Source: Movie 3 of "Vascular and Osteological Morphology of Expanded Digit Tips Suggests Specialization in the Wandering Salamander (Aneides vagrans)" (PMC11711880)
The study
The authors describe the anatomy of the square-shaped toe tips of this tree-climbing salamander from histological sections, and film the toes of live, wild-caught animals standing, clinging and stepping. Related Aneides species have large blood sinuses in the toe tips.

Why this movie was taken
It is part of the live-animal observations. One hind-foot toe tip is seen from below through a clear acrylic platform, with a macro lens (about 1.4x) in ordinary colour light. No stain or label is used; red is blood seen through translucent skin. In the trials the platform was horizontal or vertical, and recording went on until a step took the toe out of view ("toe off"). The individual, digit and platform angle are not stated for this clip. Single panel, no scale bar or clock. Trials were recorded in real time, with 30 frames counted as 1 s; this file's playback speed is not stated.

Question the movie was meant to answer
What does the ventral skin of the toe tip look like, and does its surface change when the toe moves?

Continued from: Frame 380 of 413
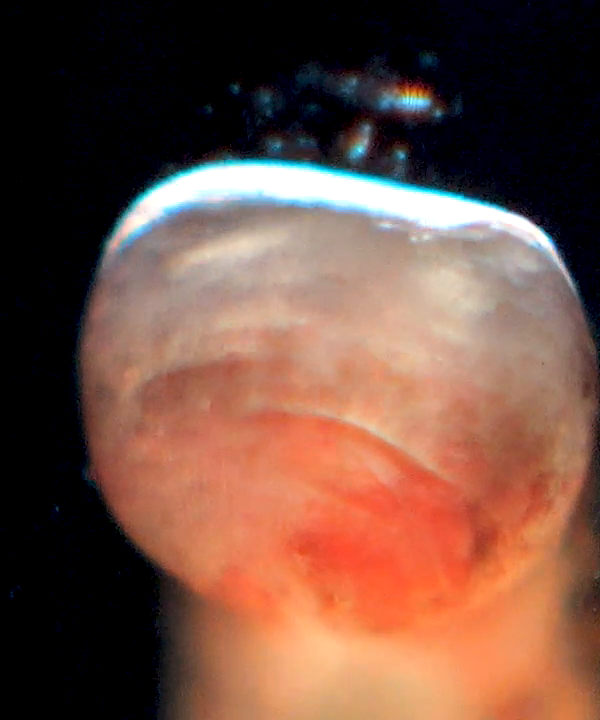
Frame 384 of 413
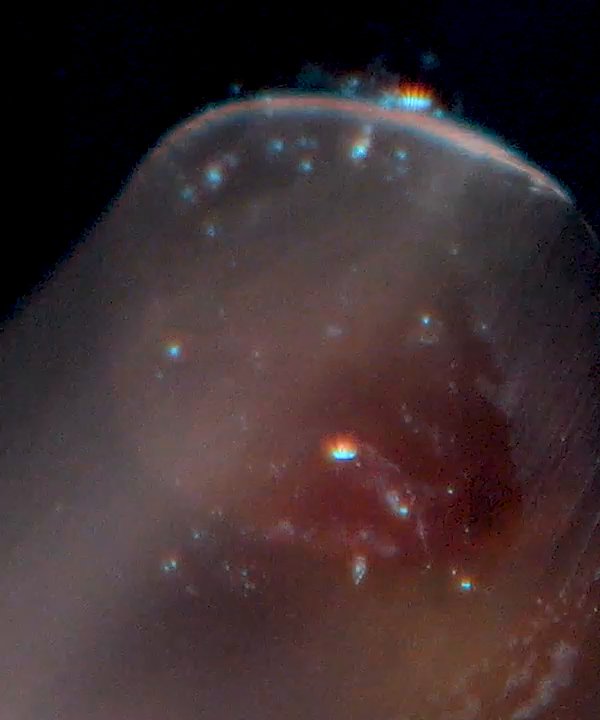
The toe now breaks contact: this is toe-off, although the tip remains in view. For three frames the margin continues distally and the pool's flush crosses the crease into the formerly pale pad, while fine parallel ridges appear in the skin opposite the pool. Then, within one frame, the ventral skin blurs and darkens everywhere and the shaft swings toward the side opposite the pool. Platform droplets stay sharp and bright, so the skin has left the focal plane, probably losing direct wet contact with the acrylic.

Such sudden release after gradual unloading suggests that a last adhesive patch held until the limb's pull overcame it. Droplets left across the old contact area fit a ruptured film of mucus or water. Those beyond the margin kept their positions as it passed over them, so the distal edge was probably already raised.

Blood reached the pad before release, consistent with decompressed sinuses refilling. A dark red area persists, but its dimming cannot show drainage because contact and lighting changed.

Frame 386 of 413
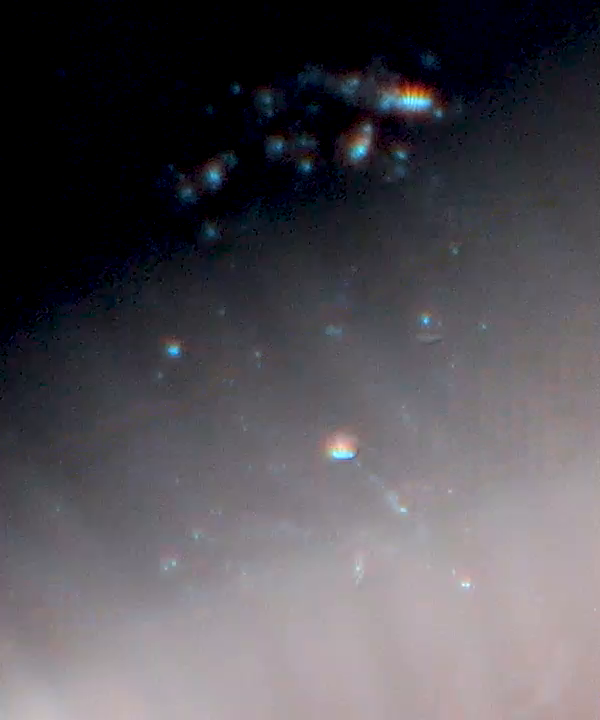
The salamander completes the step: within one frame the toe tip is gone from view, at least as fast as its release from the acrylic and in sharp contrast to the gradual unloading before it. Such speed suggests that the limb was already pulling when the last adhesion failed, and swung the freed toe away.

The toe leaves a patchy wet print, with droplets in an arc near the old distal margin, another group toward the foot, and little visible between them. Skin mucus is a likely source, gathered at contact edges or left as the film broke up, though environmental water could do the same. Faint parallel streaks also show on the platform just after release, but on the main-pool side of the print. The fine ridges lay opposite the pool, where the bare platform shows no streaks, so those ridges were probably in the skin or the film beneath it.

A broad, pale, blurred surface then sweeps in from the foot side, probably another part of the foot, limb or body. The droplets stay in place and sharp, so it seems to pass above them without contact. Blood in the freed toe can no longer be followed.

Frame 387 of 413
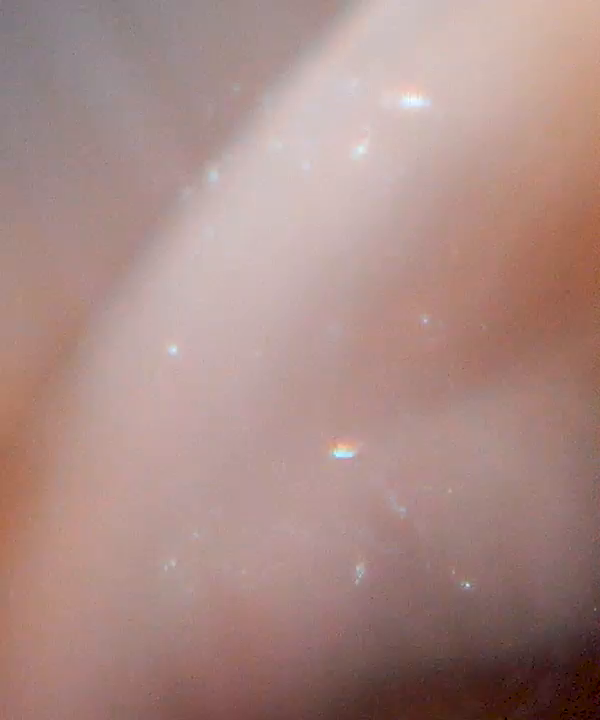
The salamander's step carries on above the print: within one frame, more of the animal sweeps over the whole old contact area. Several broad, soft-edged surfaces now overlap, including a long, pale, oblique band like a limb, a digit or the side of the body, though none can be identified. Such a rapid passage fits a limb already in swing, or the trunk advancing over the spot where the toe stood.

The animal does not touch down here. Droplets and the small streak foot-side of the largest one keep their positions and stay sharp, whereas a pressed, wet skin surface would be expected to come into focus and smear or merge them. The largest droplet looks flatter and the faint distal ones fade, but this is probably brighter tissue behind them, not drying. Pink and orange-brown tones could be blood, pigment or shading; without resolved vessels or melanophores, they say nothing about how the freed toe's sinuses are filled.

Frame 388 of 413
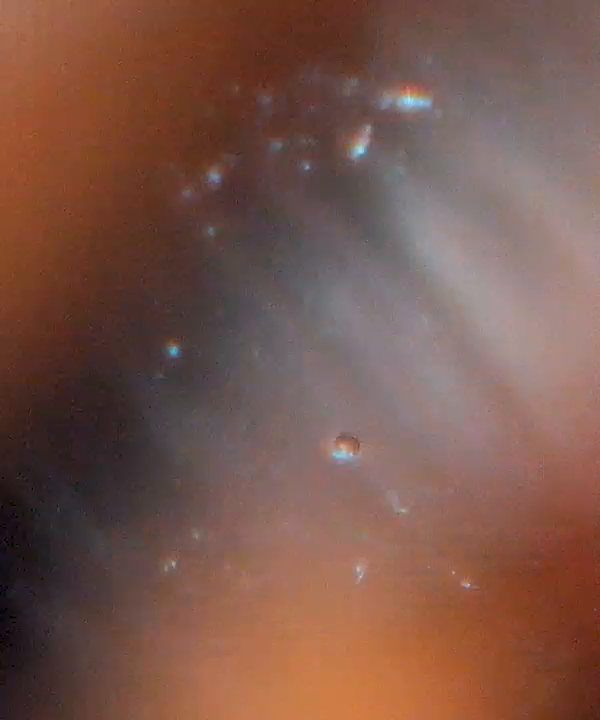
The salamander's body keeps sweeping over the print without touching down. In one frame the broad pale surface gives way to darker space and several soft, roughly parallel oblique bands, with a warm-toned blurred area toward the foot. The bands could be neighbouring digits, skin folds on the trunk or limb, or motion streaks. A near-complete change of view in one frame fits a limb still in fast swing, far quicker than the slow unloading before release.

The wet print survives the passage. The droplets keep their positions, and the faint distal ones reappear against the darker background, which supports my reading that bright tissue had hidden them rather than drying. The largest droplet now shows a rounded, dark-rimmed outline, so its flatter look was optical too; a small liquid bead or trapped bubble would refract whatever passes above it. Nothing here resolves the freed toe, its skin or its blood, so refilling or drainage of the sinuses after release remains unknown.

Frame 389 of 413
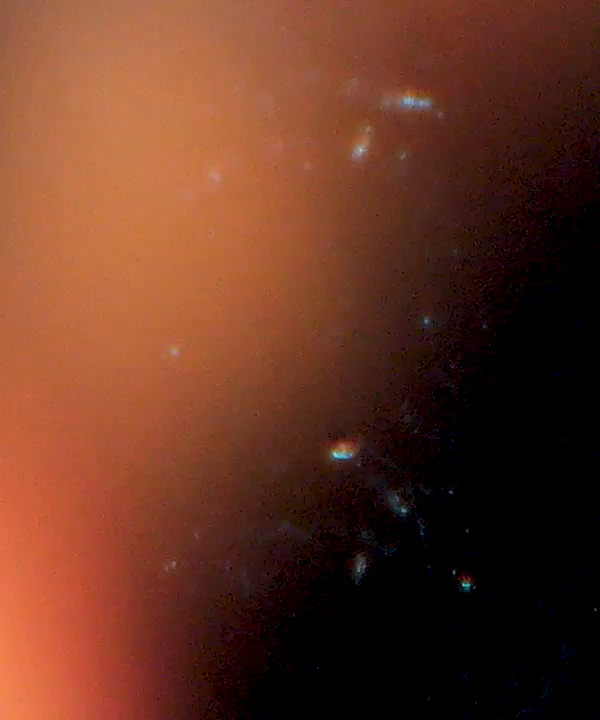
The salamander is clearing part of the print as its step continues. In one frame the oblique bands disappear, leaving dark space beside and foot-side of the largest droplet, while a smooth, warm-toned surface still covers the other side. Probably a limb or digit has swung away and a broader part of the foot or trunk remains above, though shadow could also darken the empty-looking side. The covering surface is too blurred for its colour to report blood flow.

The residue left by the grip is more extensive than it seemed. Against the dark, fine specks and a broken trail run from the largest droplet past the streak toward a droplet nearer the foot, consistent with a film that broke into beads. They were probably hidden before rather than newly laid down, since the known droplets have not moved. The largest droplet looks flat again even against dimmer surroundings, so bright tissue alone does not explain that look; changing light direction probably contributes.

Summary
The salamander's toe tip works as a soft, perfused pad on a wet surface, deformed by limb pull, load and probably flexor tendons. Times assume 30 frames per second. Through about 9.5 s the toe held its grip while blood streamed tipward along two tracts, slowed in a main pool on one side of the midline and returned footward along both lateral edges. From about 5.3 to 8.3 s (frames 161–250) the distal rim trembled at about 7 Hz while the contact skin stayed put. From frame 287 (9.5 s) the digit was pulled footward: the skin lagged and folded, the pool paled, and then the tip slid about half a toe width, leaving droplets, until about frame 325 (10.8 s). The pool refilled during the pause and as the skin twisted at frames 338–342 (11.2–11.4 s), then paled again in a second, smaller slide to about frame 363 (12.1 s). From about frame 371 (12.3 s) the tip unloaded, probably foot side first; folds smoothed and blood spread into formerly pale skin. Contact broke at frame 384 (12.8 s) and the toe was gone by 385. A wet print stayed unmoved to the end. Several lines I first read as rigid walls or bone proved to be changeable folds or contact edges.

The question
The movie answers this largely. It shows translucent, finely creased ventral skin, a broad smooth distal pad, a curved crease and uneven blood (frames 1–286), and the skin surface clearly changes when the toe moves. It buckles by 295, moves nearly as one piece through 319, reshapes at 338–342, and loses its furrow and fan of folds by 380, when blood spreads widely. Tilt probably contributes to the late change. Flow direction can be followed in the superficial streams while the toe is still. What the movie cannot show is sinus walls, pressure, or whether blood drives the shape change. A single clip of one toe, at unknown platform angle, cannot show how typical this is, and the freed toe cannot be examined.

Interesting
First, inflow in the tract opposite the pool surges about every 1.2 s, eight times before the slide (about 50 per minute). A heartbeat is likely, although the other tract shows no clear rhythm. Resting axolotls beat at about 22 per minute and anaesthetised ones at 27–48 (PMC9705478), so the rate is high but plausible. I am confident of the flow directions, less so of the heartbeat. Filming at higher speed with the heart in view would settle it.

Second, the pool pales each time the toe is pulled footward (frames 288–296 and 348–363) and reddens when the pull eases or the toe unloads. Shear squeezing blood from sinuses is the simplest reading, though stretched skin or tilt could change the redness. The coupling is clear; an adhesive role for the blood is a guess. Pulling toes with known force while imaging the blood, with serial sections or micro-CT, would test it.

Third, the toe slides for just over a second, stops and later releases abruptly, leaving droplets. Salamander clinging is helped by skin mucus (PMC13286359), and tree frog pads peel from back to front when walking (PMC6107968), which resembles the foot-side-first unloading here. I am confident of the sliding, less so that the liquid is mucus. Measuring friction and pull-off force on dried and wetted toes, and analysing the residue, would test this.

